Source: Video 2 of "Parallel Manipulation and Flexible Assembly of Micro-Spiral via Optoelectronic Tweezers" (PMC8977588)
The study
The authors use Spirulina, a natural spiral-shaped organism (52 to 360 µm long, helix about 25 to 36 µm wide), as a model micro-spiral. Spirulina in deionised water lie in a 150 µm deep chamber between two transparent electrodes, the lower one coated with light-sensitive amorphous silicon. An alternating voltage is applied (10 V peak to peak, 100 kHz in a related experiment) and a projector shines patterns onto the chip; lit areas make the electric field locally non-uniform.

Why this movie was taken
It belongs to tests in which several light spots are projected and moved at once near more than one Spirulina. The paper cites Videos 2 and 3 together, so which light-movement modes are in this file is unsure. The field of view differs between the first and last frames. No fluorescent marker is described; Spirulina look dark on blue, and the bright cyan areas appear to be the projected spots. No clock or scale bar is visible.

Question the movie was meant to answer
How, if at all, do the individual Spirulina respond as the light spots move?

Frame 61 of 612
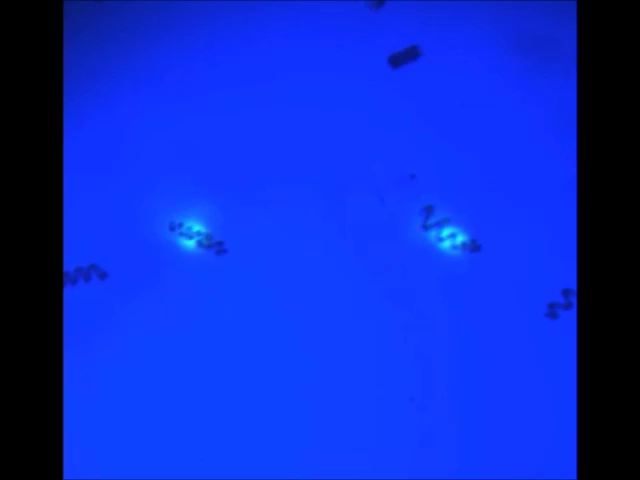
Each Spirulina is a filament of cyanobacterial cells joined end to end and wound into an open helix. Its pigmented cells absorb light, so it appears dark. Living filaments of this group can glide, but helical ones do so very slowly (median about 0.02 µm/s on agar, PMC5945045), and here the intended driver is electrical. Where light makes the silicon conduct, the field concentrates, and a polarisable body in that gradient feels a dielectrophoretic force. In deionised water, the ion-rich cytoplasm behind thin insulating membranes probably polarises more strongly than the medium near 100 kHz, which would pull filaments toward the light. The opening card announces moving Spirulina in opposite directions, which is the aim rather than a result.

Two Spirulina now each overlap a spot, with several turns in the light and both ends reaching beyond it. Both lie obliquely at similar angles, though the right-hand helix looks more open at its upper end. This fits each being held along part of its length, but a single frame cannot separate trapping from a spot simply placed over a filament. Other filaments, near the edges, lie outside the spots and can serve as comparisons: a flow shared by the whole field should move them too, while light-dependent capture should move mainly the lit pair. The compact dark rod near the top is probably a tightly coiled filament.

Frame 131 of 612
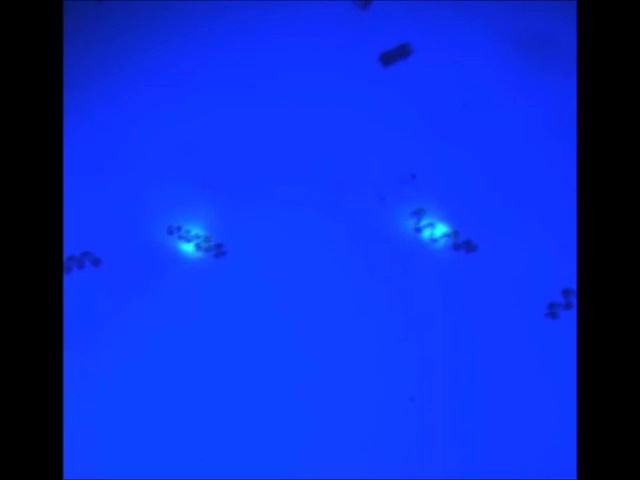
The two lit Spirulina respond to their spots with small, separate movements, as expected if each is pulled toward its own field gradient. The right-hand spot first slips along its filament toward the open end. That end then swings down and the helix settles a few degrees flatter, while the far end shifts less. Probably only the turns near the light feel a strong force, so a local pull turns the whole elastic coil against drag, and the spot outruns it. Late in the interval the left spot and its filament edge one way while the right pair edges the opposite way.

Unlit filaments complicate the comparison: the left-edge one moves steadily upward and a little sideways, the compact rod and a second unlit body at the top edge drift sideways in the same direction, and the right-edge filament stays completely still, perhaps stuck. The shared drift at the top fits a local flow better than gliding, and the right helix's sideways shift could include some of it. The left filament moving opposite to its unlit neighbour is better evidence for capture, though the displacement is small.

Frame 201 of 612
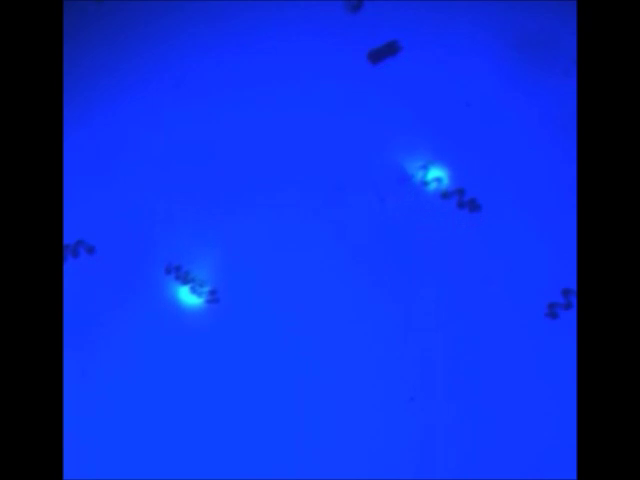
The two lit Spirulina now travel in opposite directions, each following its own spot, which is much stronger evidence for independent capture than the earlier small shifts. The left helix is carried down and the right one up, each by a little over half a body length, while the right-edge filament stays put and the other unlit ones keep their slower drift. No shared flow would split the pair this way. Gliding is also a poor explanation, since these filaments normally glide along their long axis and here both move largely sideways.

Each filament trails slightly behind its light: the left spot sits against the leading side of its coil, and the right spot slides toward its filament's upper end. This is what attraction toward the field gradient, opposed by viscous drag, would produce. Both helices keep their form and nearly their angle, the left tilting slightly steeper, so the pull on a few turns is probably transmitted through the stiff coil to the whole body.

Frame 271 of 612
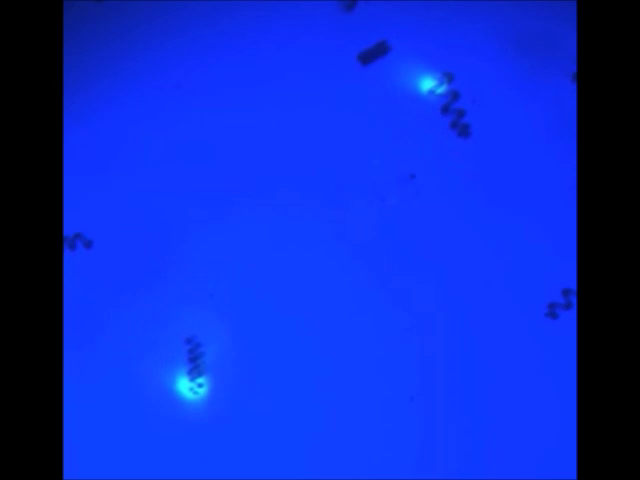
The two captured Spirulina are now towed in opposite directions by one end, and each swings into line behind its light. The left helix turns by about 50 degrees from oblique to almost parallel with its downward path, its lower end in the spot. The right helix steepens by about 35 degrees as it rises, with only its uppermost turns lit and a free tip extending past the light. Turning grows clearer midway through the interval, once the grip is near an end. An off-centre pull, with drag acting along the rest of the coil, would produce this torque. Towing also brings each long body toward its lower-drag orientation.

Both turn in the same sense, as expected when opposite ends are pulled in opposite directions. Rotating flow is unlikely, since the unlit right-edge filament neither turns nor moves. The compact rod keeps drifting away sideways until about frame 260, then halts and starts back toward the approaching right spot, still about two rod lengths off. A weak field attraction could do this, though fluid stirred by the rising helix could contribute.

With travel now more lengthwise, direction alone argues less against gliding, but the pair's continued tracking of the spots, far faster than unlit neighbours, still favours dielectrophoretic pulling. The right spot's off-axis position may mean a weaker hold.

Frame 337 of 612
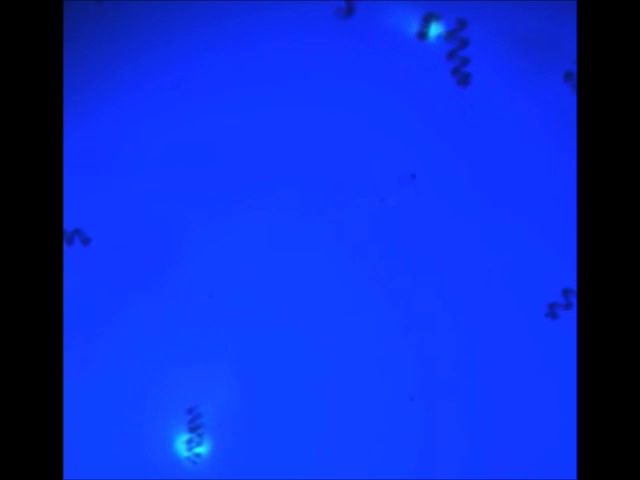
The right-hand spot now captures a second Spirulina: the compact rod, outside the light at the start, moves toward the spot ever faster as the gap closes, then slows once it reaches the light. This is good evidence for attraction that strengthens steeply up the field gradient, as dielectrophoresis predicts, since gliding would not accelerate toward an approaching spot. The motion is also opposite to the rod's earlier sideways drift, so that drift cannot explain it. On arrival the rod pivots until it stands steeply beside the light. It also looks shorter and bracket-like, perhaps because it tilts toward the vertical field, though glare could hide part of it.

The original right helix rises with the spot at a nearly constant tilt until the rod arrives, then swings almost upright and ends up beside the spot, barely lit. Its hold is looser, perhaps because the rod displaces it or the two induced dipoles repel.

The left spot slows, and its helix catches up until its lower tip passes the light, as expected when viscous drag sets the lag.

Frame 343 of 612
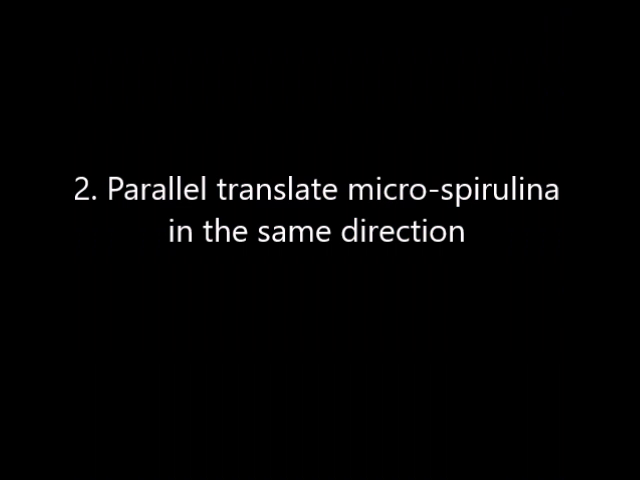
The Spirulina are still creeping with their spots in the last few frames of this sequence. The left helix edges downward with its lower turns in the light, and the compact rod and the original right helix beside it edge upward more slowly. The unlit right-edge filament does not move at all, so this is not a shift of the whole field. Motion is much slower than during the tow, because the spots themselves are slowing. The recording then cuts to a title card, so whether the filaments stay held or drift free is not shown.

The card announces a second test, moving Spirulina in parallel in the same direction, which is the authors' aim rather than a result. It is a weaker test of independent capture than the opposite motions already seen, because a shared flow or stage movement could also carry both filaments one way. Dielectrophoretic towing should make the lit filaments start, stop and turn with their own spots, with a small drag lag, while distant unlit filaments do not follow. The next scene may show different individuals, so positions should not be compared across the cut.

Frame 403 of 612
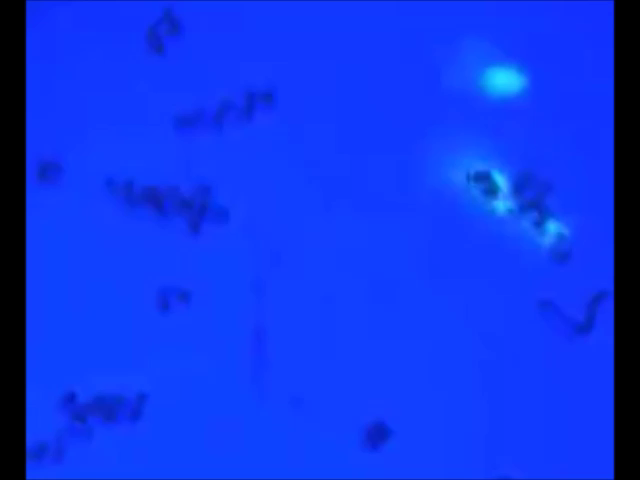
The Spirulina are now seen in a new field, and with only one frame of it after the title card no response to moving light can be claimed yet. Near the right side at least two bodies, a compact coil and a looser oblique helix, lie end to end across light. Three bright patches show: one beside the compact coil, one between the two bodies and one at the helix's far end. They are probably separate spots rather than a single spot shaded by the turns. Several spots would pull on separate turns and should resist the end-swinging seen under a single off-centre spot. The spot above the pair holds no visible filament, so it has not captured one, or has yet to be moved to one.

Several unlit filaments are useful drift controls, including a loosely wound, V-shaped one near the lit helix. The short pieces may be fragments, and the compact dark body at the bottom a coil seen end-on, perhaps standing along the vertical field. Blurred coils probably lie at other depths, where the pull would differ.

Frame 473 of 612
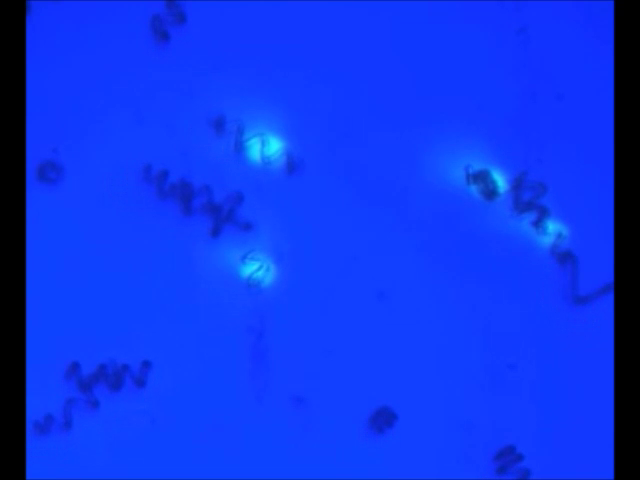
The Spirulina now show parallel steering. A pair of spots first sweeps from beside the right-hand cluster to the left group, too fast to carry a filament along, then settles there, captures one filament per spot and tows both the same way. The small coil moves faster than its slow drift into the lower spot and is carried along inside it. The longer helix swings its tilt over as its light slides beneath it and comes to rest nearer one end; when the spots advance, the light slides along several turns before the helix follows about half as far. A short body has less drag and fits within the field gradient, which probably explains its tighter hold.

The unlit filament between them lies still until the spots arrive, then creeps steadily toward and past their side of the field, through their rests as well as their advance. Starting on their arrival points to a weak pull from both lights, and helical filaments glide very slowly in other work (PMC5945045).

At right, two stationary spots lie over the cluster, which stays still while several unlit filaments drift upward; adhesion may help, since an unlit round body at the left edge does not move either. The V-shaped filament rises with that drift, then its end closes faster onto the lit coil, probably by field attraction or dipole chaining, so it is no longer a clean drift control.

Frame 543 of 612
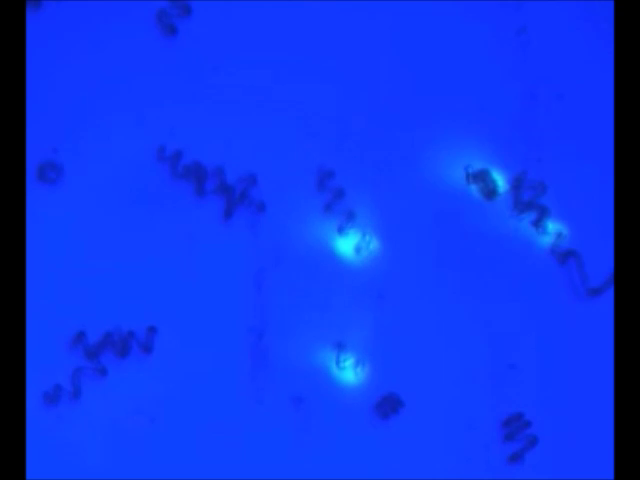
The two captured Spirulina follow their spots through a turn. They are first drawn sideways together, pause nearly as the spots do, then are pulled downward side by side, against the upward drift of most unlit filaments. A shared flow would not explain this reversal, so parallel steering is now well supported.

Around the corner, the longer helix pivots: its lit end follows first and its unlit turns trail, leaving it much steeper. An end-on pull against viscous drag would produce this torque. The small coil turns within its light, then stretches behind its upper side as the spot quickens, so its hold is less rigid than I suggested.

The unlit filament left behind keeps creeping sideways only until the spots are most of its own length away, then stops and rises with the drift while the spots descend. A weak, short-range pull from the lights explains both its start and its stop better than gliding, but it is not being towed. The right-hand cluster stays still under its stationary spots. The V-shaped filament keeps contact there while its bent limb swings aside with little change in the bend, probably an attached end with a drifting free limb.

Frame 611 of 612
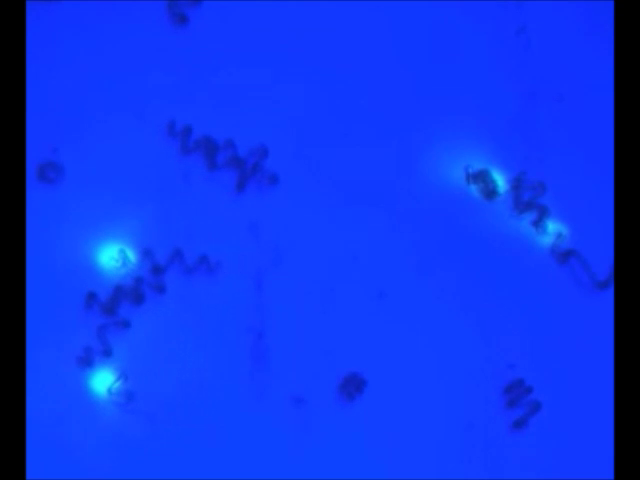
The two captured Spirulina are steered through another corner, from descending to moving side by side toward the left edge, while the unlit filament above drifts slightly the other way. The longer helix pivots around its lit end, its dark turns swinging from above the spot to trailing almost horizontally. The small coil likewise moves from above its light to the trailing side. Both hang at the rear edge while the spots advance fastest, as expected if viscous drag opposes a local pull.

Neighbours show how far the pull reaches. The unlit compact coil shifts sideways toward the lower spot by about its own width as the light passes, then stops and only rises with the drift, so it was tugged but not captured. The unlit filament at left speeds up once the spots flank it: its upper end closes on the towed helix while its lower end swings to the edge of the lower spot, so it comes to span the gap between the two lights. Field attraction at both ends, or dipole coupling with the towed bodies, probably explains this. Parallel steering therefore works, but selectivity falls when filaments are close. The right-hand cluster stays still beneath its stationary spots.

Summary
Spirulina are helical filaments of pigmented cyanobacterial cells. Light makes the silicon locally conductive, and the ion-rich cytoplasm behind insulating membranes probably polarises in the resulting field gradient. Filaments are then pulled toward the light against viscous drag. With no clock, times here are frame numbers.

The first card announces motion in opposite directions. From 61 to 201, two lit filaments go from small shifts to clear travel, the left down and the right up, by just over half a body length from 131. By 271 each is towed by one end and swings into line behind its spot. The unlit compact rod drifts away until about 260, then reverses and by 337 has accelerated into the right spot, while the original right helix ends beside it, barely lit. The captured bodies are still creeping when the scene ends.

After the title card at 343, which announces motion in the same direction, a new field appears at 403. By 473 a pair of spots has swept in, captured two filaments on the left and towed them the same way. By 543 they are drawn sideways and then down, against the drift of most unlit neighbours, and by 611 they turn the corner toward the left edge. A cluster under stationary spots stays still, held by light, adhesion or both.

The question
Individual Spirulina follow their own spots, with a short lag, and reorient when pulled off-centre. The movie answers this clearly for steering. Opposite motion (frames 131 to 271) is the strongest evidence because no shared flow splits a pair that way. Parallel motion through corners (473 to 611) agrees, with most unlit filaments continuing to drift up as the spots descend. Selectivity is only partial: a bystander rod is captured at 337, an unlit filament creeps while two spots flank it and stops when they leave, and another closes on a towed helix and a spot by 611. The mechanism is inferred, since no run with voltage off, or changed frequency, is shown. Few filaments were followed, and 343 and 403 add little.

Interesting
First, the hold differs between bodies and along them: the small coil stays largely within its light, while spots slide along longer helices. Drag probably explains most of this, but cells could also differ in membrane integrity or ion content; in other optoelectronic tweezers work, live cells were attracted to light and dead ones, having lost ions, repelled (PMC13305033). I am moderately sure of the difference and unsure of its cause. Viability staining and single-filament frequency sweeps, with lengths matched, would test it.

Second, filaments close onto lit neighbours, as the V-shaped one does by 473 and the left-hand one by 611. This could be dipole coupling, direct field attraction or sticky surface polysaccharide. I am fairly sure of the contact. Switching off the voltage would show whether they separate.

Third, unlit filaments move unequally: in the first scene the rod and a top-edge body drift sideways together, the left-edge filament moves mainly up, and the right-edge one does not move. Depth-dependent flow and adhesion are the likelier causes; gliding is less likely, because helical filaments glide at a median of about 0.02 µm/s on agar (PMC5945045), but with no clock or scale bar I cannot exclude it. Tracking living and killed filaments beside tracer beads, with the voltage off, would separate them.

